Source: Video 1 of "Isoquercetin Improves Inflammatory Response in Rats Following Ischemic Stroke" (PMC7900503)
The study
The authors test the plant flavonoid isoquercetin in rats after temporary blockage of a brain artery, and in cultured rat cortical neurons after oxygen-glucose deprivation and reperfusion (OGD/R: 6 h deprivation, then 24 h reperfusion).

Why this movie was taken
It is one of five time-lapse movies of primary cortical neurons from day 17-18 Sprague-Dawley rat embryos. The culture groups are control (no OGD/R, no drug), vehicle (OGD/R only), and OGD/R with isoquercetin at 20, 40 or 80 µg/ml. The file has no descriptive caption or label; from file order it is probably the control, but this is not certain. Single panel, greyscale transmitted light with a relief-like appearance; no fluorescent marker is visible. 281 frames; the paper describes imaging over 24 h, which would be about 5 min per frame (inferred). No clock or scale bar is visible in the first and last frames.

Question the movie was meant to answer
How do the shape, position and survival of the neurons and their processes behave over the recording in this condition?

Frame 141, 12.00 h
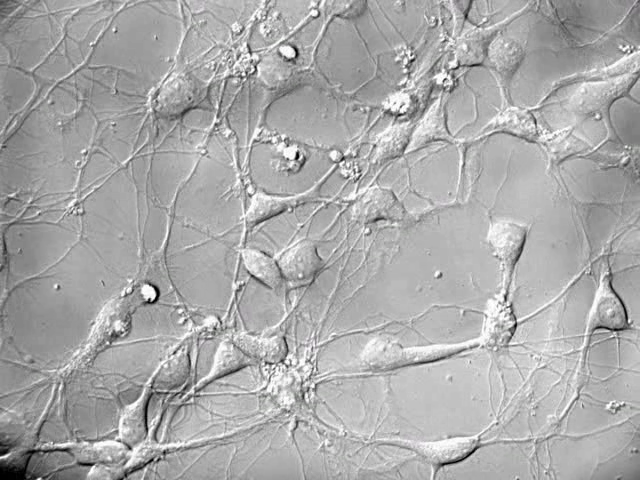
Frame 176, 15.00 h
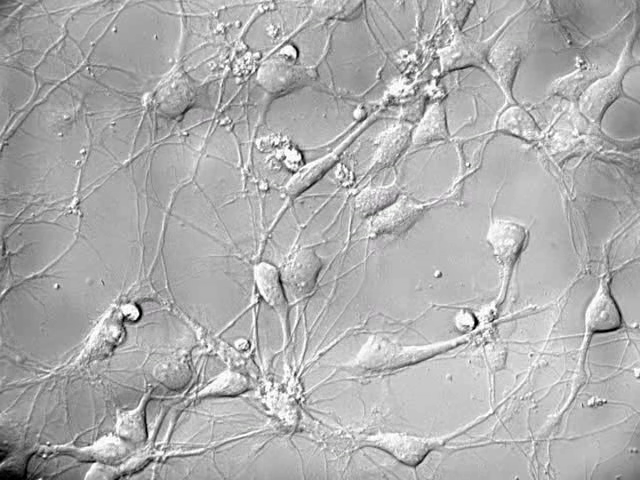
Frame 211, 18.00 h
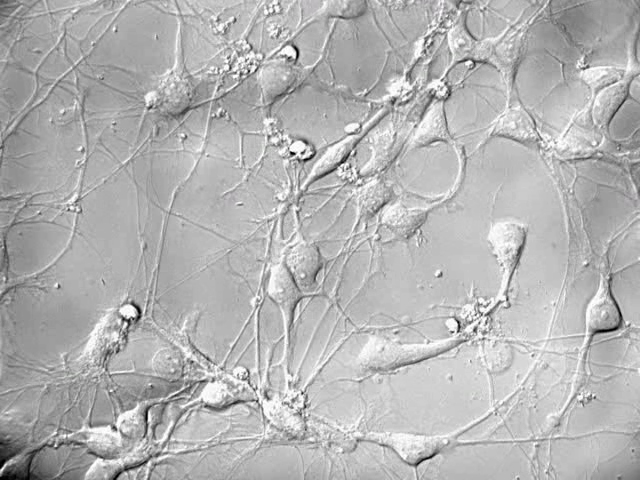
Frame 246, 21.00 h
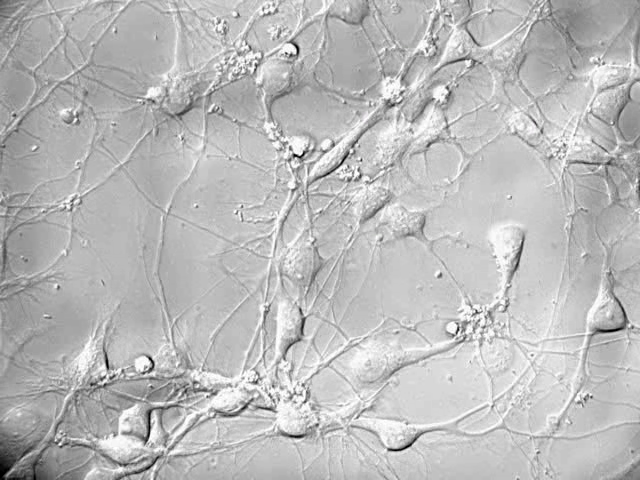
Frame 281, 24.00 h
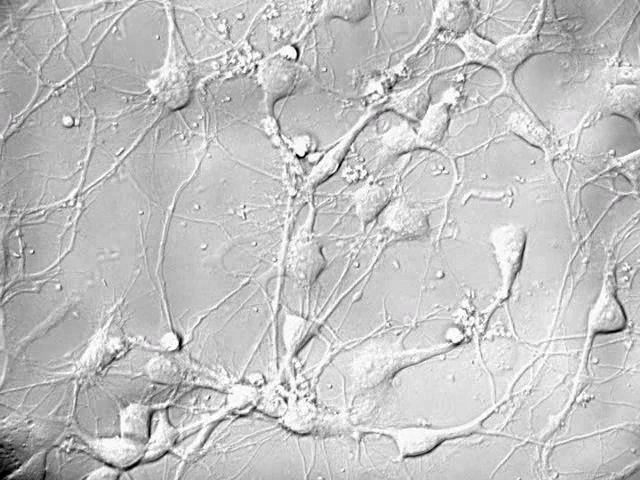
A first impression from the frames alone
Rod-like objects become both free-moving and locally fixed, with a long chain at the end. Seen: short rods appear from about 17 h and become more numerous. A cluster left of the central cable stays near one place from about 20.5 h, and an elongated chain-like object lies in the upper-right open space at 23.3-24 h. The fixed cluster adds to the earlier description of unattached rods. Inference: bacteria may be settling and forming microcolonies or filaments in the presumed control, which would matter for interpreting survival. No species can be assigned.

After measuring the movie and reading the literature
Bacteria settle and divide in the control culture
In the last seven hours of the published control movie, rod-shaped bodies that look and behave like bacteria increase between the rat neurons; one landed and became two, and three others lengthened on the spot and suddenly shortened again, as expected of dividing bacteria.

No stain, culture or fast imaging is available, so the identity, swimming and source of these objects, and any effect on the neurons, remain untested. What follows is one control movie.

From about 17 h short rods appear on empty glass between the neurons. Objects lasting a single frame number 3-7 per 24 frames for most of the recording, then 12, 25, 39 and 61, doubling in roughly 1.9 h with wide limits of 1.1-2.7 h. The searched empty area does not grow.

Some settle. One founder lands at frame 203, becomes a rod, narrows at 219 and is two bodies at 220. Of five attached bodies measured later, three lengthen and then suddenly stay shorter, five times in all: one rod at 248, 261 and 272, a second at 272, a third at 274. A fourth shortens only in the last frame, and the fifth changes too little to count. Two intervals in one rod were 67 and 57 min; the founder took 87 min from landing to splitting.

Some results weaken this. A fixed speck also triggered the shortening test, through brief jumps when objects passed. Two of the five events share frame 272, where local focus may have changed; tip tracking found little regrowth of one rod afterwards; and one growth segment is noisy. Still, the founder's splitting, the rod shape and the rise in number together are hard to explain by debris.

The first reader's microcolony idea fits poorly. The left cluster holds about three bodies for about three hours, and none of the five events leaves another body there. Cells held at one end and losing the outer daughter would explain this, but the departure is not seen, and the founder's two products were both still present one frame later. The chain is absent at 266 and complete at 267, then swings from one end, so it arrived rather than formed there.

Of four companion movies, only Video 2 shows sharp rods, three of them, with no rise or settling; sparse cells elsewhere cannot be excluded.

The supplement confirms the movie is the control. Fig. 5B prints the chain at 24 h, unmarked, and the passages found do not mention contamination. Supplementary images 1, 2, 3 and 6 add no sign of it; 4 and 5 were not opened. Rod contamination seen by time-lapse (PMC11622401) and one-pole attachment with loss of dividing cells (PMC11263347) are known. What is new is this instance, mainly a quality warning. The control still has the highest survival in Fig. 5C, so no bias in the drug comparison is shown.

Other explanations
1) Debris drifting in or focus change (about 3% as the full explanation). FOR: debris is common; last two frames and perhaps 272 differ in focus. AGAINST: slow growth, three of the 5 events fall at 248, 261 and 274, away from these frames, and a body that becomes two at 219-221.
2) Neurite tips or cell fragments (about 2%). FOR: tips pass beside the left cluster and enter the automatic counts. AGAINST: unconnected crisp rods in empty areas.
3) Attached rods tilting rather than growing (about 15% for the sawtooth, not for the founder). FOR: dots do tip into rods (205-206). AGAINST: slow rises, sudden falls, notches at 219, 271 and 280.
4) Cells arriving rather than being born there: true for some. Two rods appear beside a loop dot at 263-264 and the chain at 267.
5) Retained-daughter microcolony: poor fit to the left cluster (about three bodies for about 3 h), though later patches were followed too briefly to exclude it.
6) Yeast or fungal thread for the chain alone: about 10%.

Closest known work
Nearest contamination case: PMC11622401 (opened passages). Same: rod-shaped bacterium noticed during time-lapse culture. Differs: embryo well, acknowledged and identified as Massilia timonae; no single-cell division history in the passages read.
Nearest mechanism: PMC11263347 (opened passages). Same: dividing attached E. coli hold mainly by the old pole, divide about every 40 min and lose cells by detachment. Differs: known pure culture under flow.
Abstracts only: PMC5856753 (polar adhesion), PMC7042694 (reversible attachment); PMC7603027 (Ralstonia contaminant of cell cultures).
Left as new: only that this published neuronal control movie, and its printed 24 h panel, contain apparently growing bacteria not noted in the passages found.

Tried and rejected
A check counter: showed the late rise but high debris background elsewhere, so counts were not compared between movies. A check lines on the loop rods were misplaced; replaced by a check. A check founder lengths were contaminated by a neurite and its doubling fit crashed; the fit was redone in a check. Isolated-dot cycles, claimed in my first draft, are dropped because changes are near noise. Right-loop division is not counted, as only one frame follows. 'Once an hour' rests on two intervals in one rod; the founder took 17 frames (87 min). Upper-left body also fell at 262 for one frame (11.7 to 7.7 px, from a single high value at 261); not counted. Chain growth after 268 rejected because lengths merge with neighbours. A 45-degree speck near (103,293), visible from frame 150, is not one of the late rods.

